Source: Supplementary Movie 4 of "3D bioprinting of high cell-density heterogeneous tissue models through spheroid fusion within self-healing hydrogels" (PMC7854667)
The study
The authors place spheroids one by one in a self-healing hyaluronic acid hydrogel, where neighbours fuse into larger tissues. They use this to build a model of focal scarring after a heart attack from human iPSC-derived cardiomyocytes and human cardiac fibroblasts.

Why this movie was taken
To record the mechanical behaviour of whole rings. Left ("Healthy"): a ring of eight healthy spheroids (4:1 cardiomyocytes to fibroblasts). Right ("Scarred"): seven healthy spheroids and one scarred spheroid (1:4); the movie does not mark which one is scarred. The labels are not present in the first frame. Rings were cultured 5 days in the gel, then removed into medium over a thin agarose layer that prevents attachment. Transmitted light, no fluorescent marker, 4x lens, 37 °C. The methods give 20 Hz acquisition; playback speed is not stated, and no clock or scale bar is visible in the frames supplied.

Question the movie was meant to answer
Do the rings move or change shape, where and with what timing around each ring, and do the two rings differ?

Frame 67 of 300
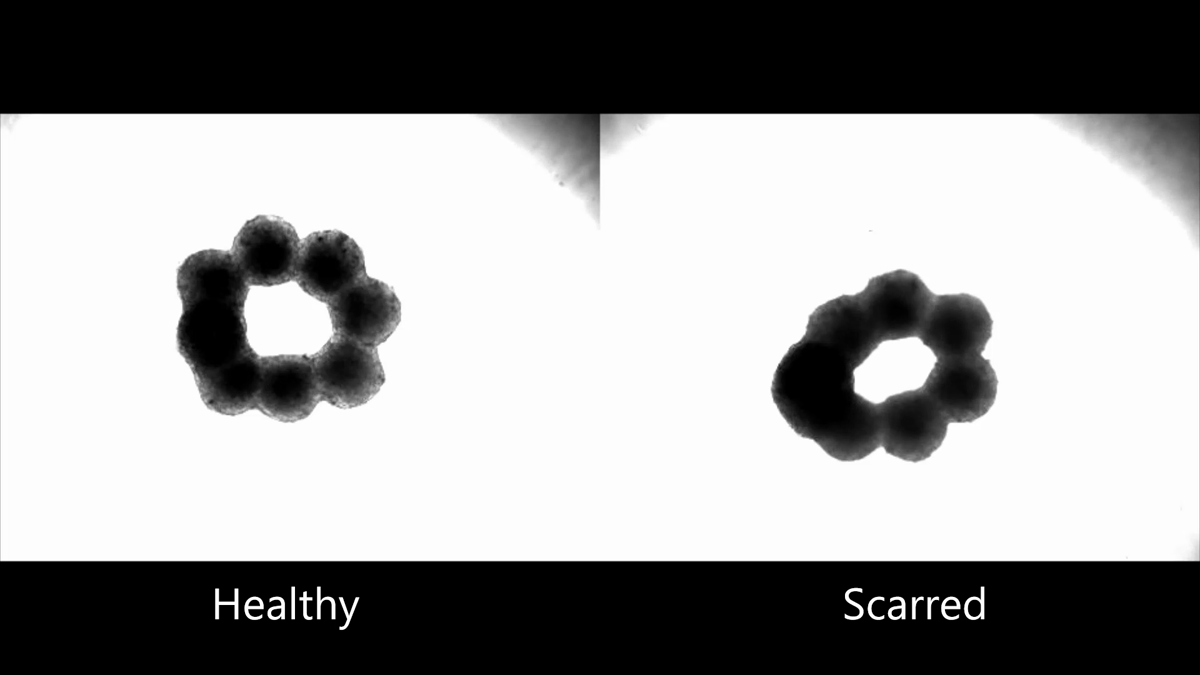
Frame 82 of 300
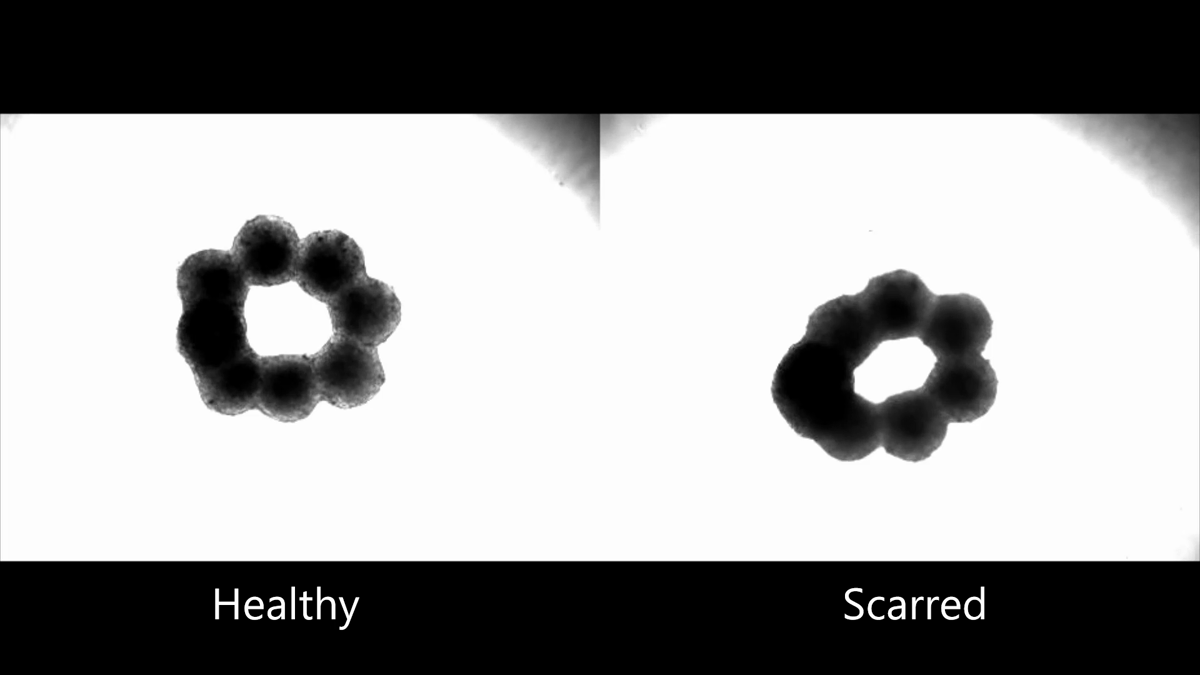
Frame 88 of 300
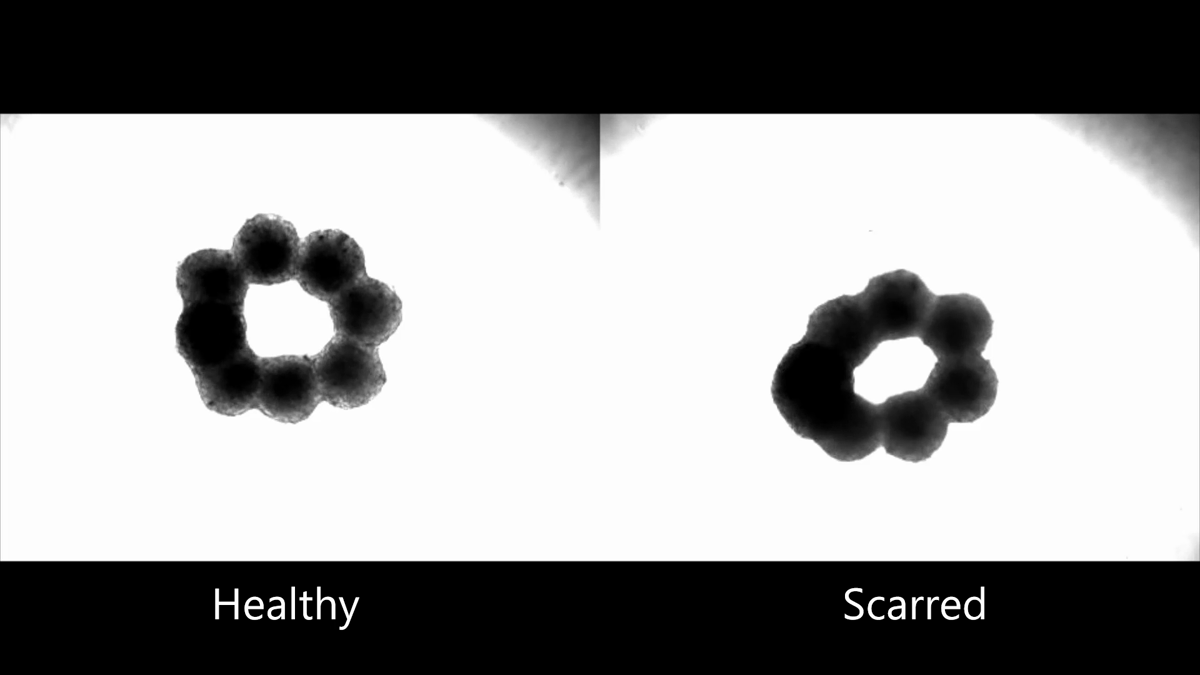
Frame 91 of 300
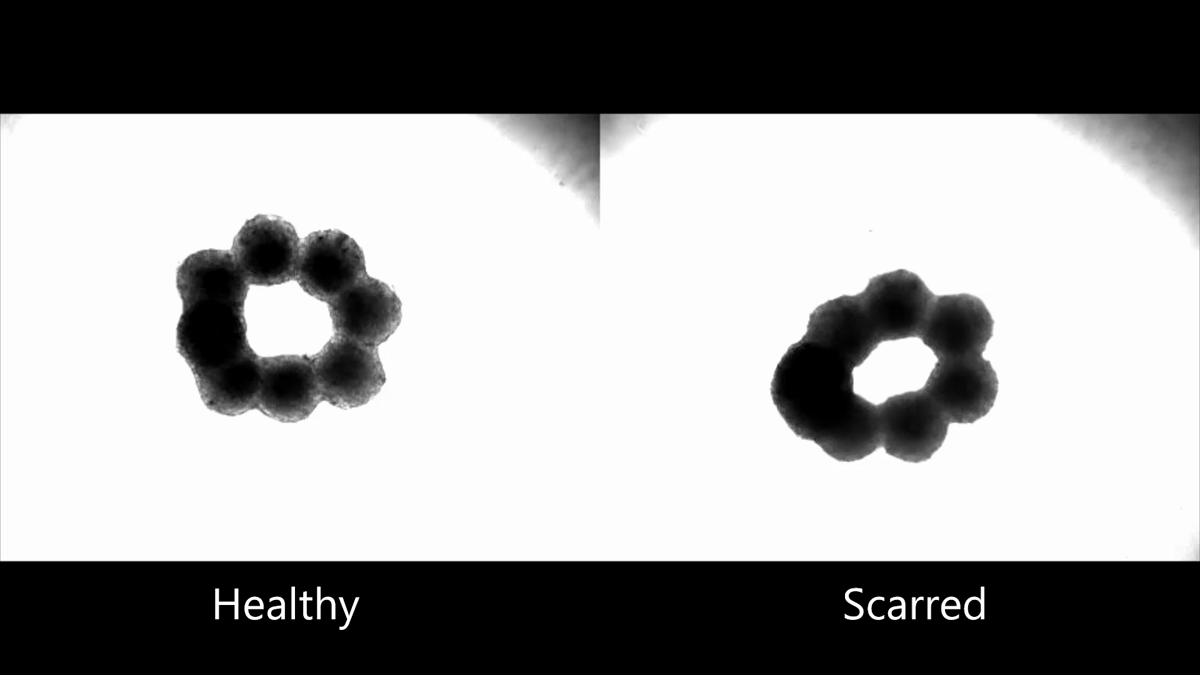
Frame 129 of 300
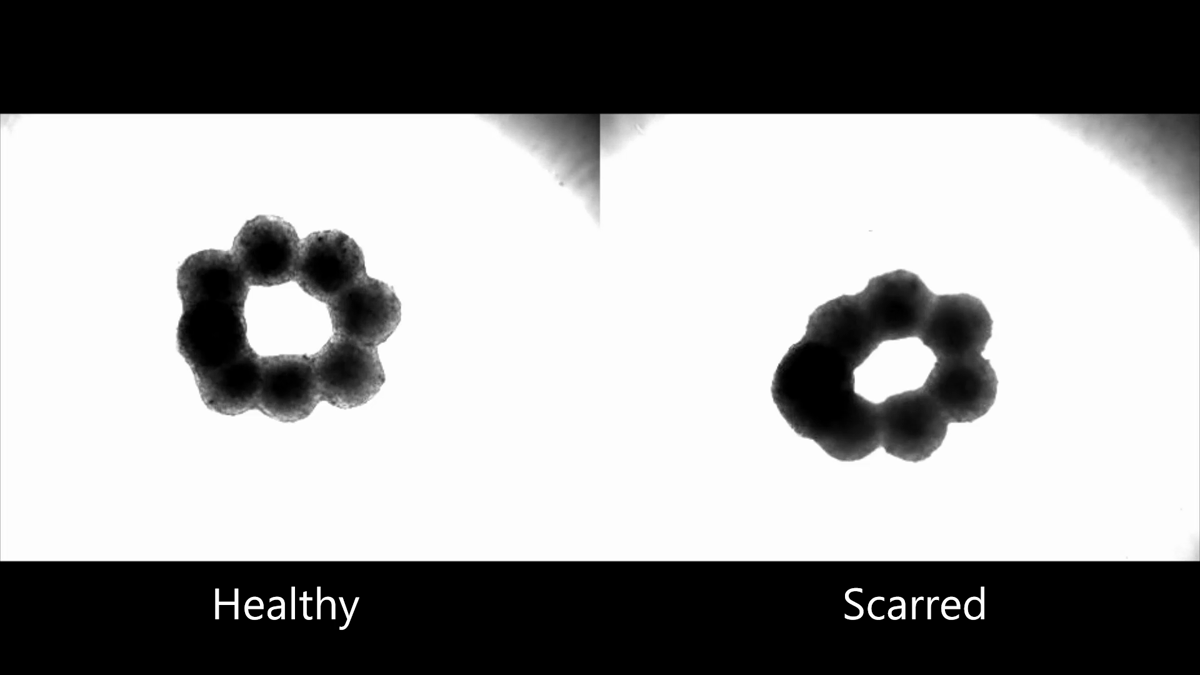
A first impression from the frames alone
The rings widen in systole: the hole and outline open when the muscle contracts. Seen and measured in the notes: at each of six beats the hole opens (about 5% in area in the healthy ring, about 4% in the scarred ring) and the outline spreads, within about 0.1 s if 20 Hz is played in real time. It then returns in about a quarter of a second, with a slow tail. The fast onset and slower return make the wide shape systole. Established: muscle shortening along a closed loop should close its hole. Inference: the net active shortening is not along the loop. Cells may shorten across the tissue, through its depth or around its cross-section, so that a volume-conserving tube lengthens like a muscular hydrostat. Alternatively, a buckled ring may flatten. In either case, fused spheroids would not behave as a circumferential muscle ring, which matters if such rings are used as force gauges or chamber models.

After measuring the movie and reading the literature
Rings of heart muscle open when they contract
In one movie of two beating rings made of fused human heart-cell balls, the central hole and the outline grew at all 12 beats instead of closing like a purse string; why is untested.

What cannot be tested comes first: there is no depth view, no cell-orientation map of these rings and no calcium recorded with this motion, so the cause of the widening is open.

The widening itself is firm. A closed loop of muscle that shortens along itself should narrow its hole. At 12 of 12 beats in 2 of 2 rings the hole instead grows about 4% in area and the outline 1.4% (healthy) or 0.9% (scarred), with mean sham changes at most 0.06%. The rings beat independently and the sign holds at thresholds from 70 to 230. Blur or brightening would move the outline inward; magnification or tilt would scale both areas equally. Magnification with blur could nearly fit the areas, but edges stay sharp, the well edge is constant and the image residual is fourfold above noise.

The wide state lasts 0.2-0.27 s of a 1.6 s cycle and starts within about 0.1 s, if played at 30 fps in real time, as repeated frames and matching period suggest. I infer systole.

The motion is near an even 0.8-1% dilation, not outward everywhere: 81-89% of directions in the healthy ring. Neighbouring beads separate in 7 of 8 and 6 of 7 pairs. In the scarred ring 8 of 9 concavities thin. In the healthy ring only 12 of 16 do, and crowns narrow in 9 of 16, against widening in 6 of 8 by another method. Thus bead rounding is suggested in one ring and unproved in the other.

Net tension across the tissue rather than along the loop is my leading account, a little under even odds. Flattening of a slightly buckled ring is close behind, and bending or rolling remains. The reader's muscular-hydrostat idea is therefore possible, not shown. With one ring per type, nothing can be said about scarring: the hole changes are alike and the outline difference may be shape.

The paper reports synchronized contraction and an unsigned amplitude in Fig. 5b; I found no direction in the text, Fig. 5 or supplementary text searched, though supplementary figure pages were not viewed. The nearest known result is a ring moulded around a soft pillar, which squeezes it. New here is the opposite sign in two post-free rings. One fused-tube paper uses an area ratio that could hide a precedent. A side view of a beating ring would separate flattening from thinning.

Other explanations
1. Flattening of a buckled or saddle-shaped ring (about 30-35%). For: free ring; darkness on the left of both rings suggests overlap in depth; a slope change of about 8 degrees gives 1% (inference); positive radial and loop strain is compatible. Against: both hole axes grow alike and most spacings share it; thinner junctions are not expected from flattening alone. Not excluded; may coexist.
2. Unequal contraction bending the wall or rolling the tube about its own axis (about 10-15%). Not excluded by a projection.
3. Optical or rigid artefact (under 5%). Blur or brightening moves the outline inward while the hole grows; magnification or one-axis stretch changes both areas by the same percentage. Magnification plus mild blur could mimic the areas and a fit of that kind leaves only -0.03% (hole) and +0.44% (outline) in the healthy ring, 0.91% and 0.24% in the scarred ring, so the areas alone do not exclude it. Edges do not soften (24.8 to 26.7, 21.95 to 22.06; 40.6 to 40.3, 30.9 to 31.6), the well edge is unchanged, and image residual is fourfold above noise. 1% at 4x would need a large lift in 0.1 s (inference).
4. Phase reversed (under 5%). Needs contraction for about 85% of the cycle. The paper's unsigned profile has brief peaks, but is not independent proof.

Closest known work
Nearest: PMC11001295 (opened): hiPSC-cardiomyocyte/fibroblast rings around a soft gel pillar, aligned striated fibres, compact the pillar when they contract. Same: ring of similar cells. Differs: opposite sign, moulded around a pillar. Left as new: outward motion of hole and outline in 2 post-free fused-spheroid rings.
PMC6296519 (opened): fused tubes and spheroids scored as contracted area/minimum area; passages read give no lumen direction, and the formula could imply that area grows, so a precedent is possible.
PMC7265390 (opened): fused constructs, needle-tip motion as force; no inward or outward statement in passages read.
PMC7033479 (opened): single spheroids, outer cells along curvature; unsigned video analysis.
PMC6622471 (opened): organoid fractional area change; no ring or sign found.
PMC10643565 (opened): clusters measured at several angles and depths; beating inherently 3D.
PMC5929561 (opened): fused rods contract; no length change in passages read.
Nine searches found no ring reported to widen in systole; titles and abstracts only.

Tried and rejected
Blur, brightening, magnification and one-axis stretch as sole causes. Similarity or affine plus blur and gain: areas nearly fitted, image not. Calcium phase from Movie 5: area rises with calcium, but thresholding a brightening masked image gives this anyway, so not used as evidence. Movie 3 has the same limits. Bead strain tensors: noisy or spoiled by saturation; reported only as counter-evidence. Notch depth: deeper in 9 of 16 healthy and 8 of 9 scarred concavities; many of the 16 are rim bumps, not true junctions. First margin script crashed on the scarred ring, so its per-angle outward fraction is missing; its crown list in a check was cut off after two entries (+0.31, +0.40%). My first draft counted six selected scarred junctions; the full count is 8 of 9. One guessed paper id was not available.

